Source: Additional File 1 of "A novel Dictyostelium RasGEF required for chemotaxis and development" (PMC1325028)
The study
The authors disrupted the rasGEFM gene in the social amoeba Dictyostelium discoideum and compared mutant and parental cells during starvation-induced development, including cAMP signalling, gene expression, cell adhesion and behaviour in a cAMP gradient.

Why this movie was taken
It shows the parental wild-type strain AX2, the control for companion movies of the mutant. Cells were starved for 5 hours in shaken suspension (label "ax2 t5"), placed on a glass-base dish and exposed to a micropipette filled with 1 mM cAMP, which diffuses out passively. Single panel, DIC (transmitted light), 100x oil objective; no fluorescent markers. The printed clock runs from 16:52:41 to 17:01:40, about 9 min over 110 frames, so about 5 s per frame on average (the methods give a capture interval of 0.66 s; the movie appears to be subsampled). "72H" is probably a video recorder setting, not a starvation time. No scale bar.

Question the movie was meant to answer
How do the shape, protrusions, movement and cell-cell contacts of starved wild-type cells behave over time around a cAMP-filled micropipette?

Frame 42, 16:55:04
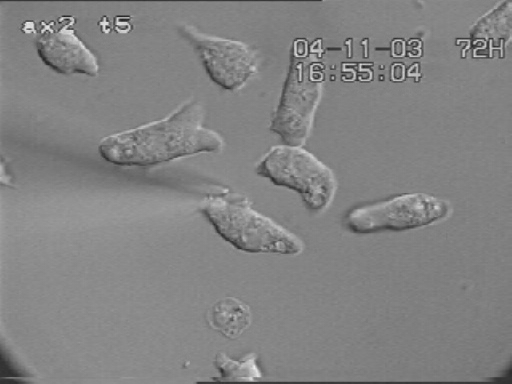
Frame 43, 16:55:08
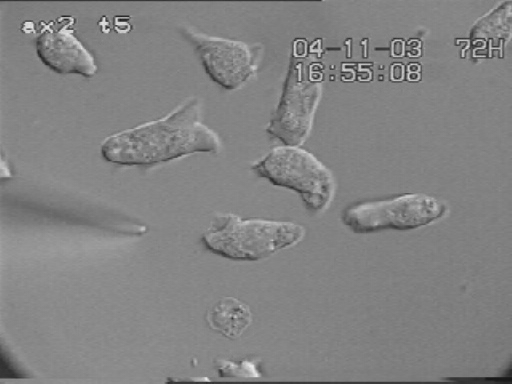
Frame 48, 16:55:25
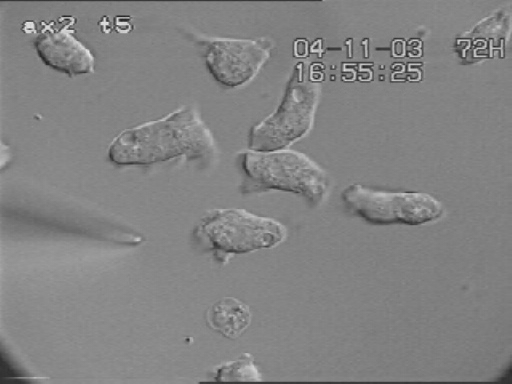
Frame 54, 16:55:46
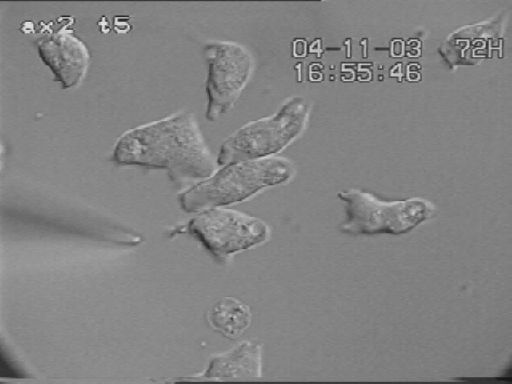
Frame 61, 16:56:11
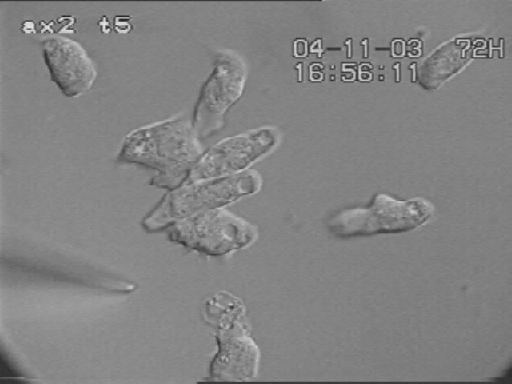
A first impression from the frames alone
The first cell to reach the source loses polarity and is overtaken. Seen: it was the fastest cell before arrival, long and single-fronted. After its ruffled front surrounded the tip area (16:54:50 to 16:55:04) and the tip moved away, it stayed short, broad and ragged, with spikes on several sides, until 16:56:38. It advanced little, although it was closest to the new tip at first, and neighbours passed it. Established: saturating cAMP flattens receptor-occupancy differences across a cell, and strong uniform stimulation can cause rounding or all-round protrusion. Inference: meeting the concentrated source may leave a lasting loss of polarity, by saturation, adaptation or receptor internalisation, beyond the exposure itself. Pipette contact or mechanical damage could explain the same result.

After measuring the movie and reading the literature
Amoeba touching cAMP pipette slows, stays oriented
After one amoeba touched a needle leaking chemical attractant and the needle was moved, it stayed short and slow for the 90 seconds it was filmed, but it kept a front and a rear and went on pushing out towards the needle.

What cannot be tested comes first: there is no buffer-filled pipette, no cAMP pulse without touch and no signalling reporter, and only one wild-type cell is filmed touching the tip and then having it moved. Cause is therefore open.

The cell (B) did become short and slow. Length-to-width ratio fell from 3.0-4.2 on approach to 1.6 by frame 49 and 1.3 by frame 69; speed fell from 2.2 to about 0.5 px/s. Neighbour A overtook it in frames 54-60.

It did not lose polarity. In 11 of 11 intervals after the tip moved, 79-100% of newly covered area lay in the half facing the tip, against 98% during B's own approach and 85-100% for an untouched cell. Its posterior vacuole stayed opposite the tip. Nor was the slow state new: before contact B had a ratio of 1.6-2.1, a ragged front and 0.65 px/s, and untouched cells C and D moved at 0.4-0.7 px/s. B was not uniquely fastest; A approached at about the same speed and neared the tip earlier.

Part of the event is mechanical. Between frames 42 and 43 the pipette, on which B's front was ruffling, was moved. In 4 s B shifted 13.6 px and its axis rotated about 33 degrees; its later steps were 1.5-4.1 px, and debris and neighbours barely moved.

Three measured cells had the tip moved away when it was close; 3 of 3 shortened and 2 of 3 re-elongated on film. A, with no visible contact, recovered about 100 s after the tip moved (ratio 1.9 to 4.8). A mutant cell in Additional File 3 did touch; its ratio went from 2.35 to 1.45 and back to 3.13, and it reached the new tip again. B had not recovered when its record ended at 90 s, because the film then cuts by almost three minutes. 'Lasting' cannot be claimed.

Against my reading: B ended rounder than A's or the mutant cell's measured minimum, although it was nearly in line with the new tip and needed less turning than A.

The best reading, inferred at about 60%, is ordinary reorientation plus dislodgement, perhaps with a sudden fall in cAMP, which is known to suppress directed movement (PMC4272253). Turning to a moved source is known (PMC3096608). A chemical after-effect is possible (about 10%) but rests on one displaced cell. The source paper's passages and Fig. 13 describe only polarised approach and streaming; Fig. 14 shows a brief F-actin response in suspension.

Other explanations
1. Lasting after-effect of high cAMP (saturation, adaptation or receptor loss): about 10%. For: closest exposure; lowest L/W; no recovery on film. Against: protrusions stayed tip-directed (11 of 11 intervals); similar slow state before contact; a touching mutant cell recovered; only 90 s filmed. 
2. Sudden fall in cAMP when the tip left: about 15%, and may combine with the lead reading. For: A also slowed after the tip moved; directed movement and front Ras activation were absent in temporally decreasing gradients (PMC4272253). Against: B's protrusions still pointed at the new tip. 
3. Mechanical injury beyond dislodgement: about 8%. For: abrupt shift and rotation. Against: ruffling continued and no swelling was seen. 
4. Chance variation in one cell, or crowding by A: about 7%. For: B had a similar state earlier. Against: onset coincides with contact and withdrawal, before A arrived. 
Stage movement or splice at frames 42-43: excluded, debris did not move.

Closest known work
Nearest: PMC3096608 (passages opened): reorientation of simulated cells after the source is moved, compared with real cells; in steep gradients cells often make a new pseudopod directly towards the source. Same: turning to a moved source. Differs: no tip contact or dislodgement. 
PMC4272253 (passages opened): no front Ras activation or directional migration in temporally decreasing cAMP gradients. Same: cAMP falling in time. Differs: microfluidic gradients; B kept tip-directed protrusions. 
PMC8362602 (passages opened): c2gapA-null cells lose speed, directionality and polarity in gradients from sources above 1 uM, unlike wild type. Differs: mutant, during exposure. 
PMC7066204 (passages opened): saturated receptors cannot read front-rear differences; mainly simulations and folate assays. Differs: no memory after exposure. 
Left as new: one touching wild-type cell with short shape and low speed for at least 90 s but tip-directed protrusion. Searches found no direct match; they cover only open titles and abstracts.

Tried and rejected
Automatic outlines failed where B touched A (frames 23-35, 50-69), so hand outlines were used, with roughly 10% uncertainty (judgement, not measured). Merged outlines (A in frame 1 and near frame 19) are not used for shape; A's approach speed uses an end frame (19) in which outline and tip may be fused, so 2.26 and 2.22 px/s are only roughly equal. 'Lost polarity' was tested by direction of area gain and failed in 11 of 11 intervals; the hand-outlined 8 of these carry tracing error, the 3 automatic ones agree. A splice or stage shift was excluded. Phase correlation on D at frames 19-20 (15-16 px) was spurious, with the pipette inside the box. The second part of the film (frames 86-110) offered no cell touching the tip and then having it moved. No scale bar, so no absolute speeds.

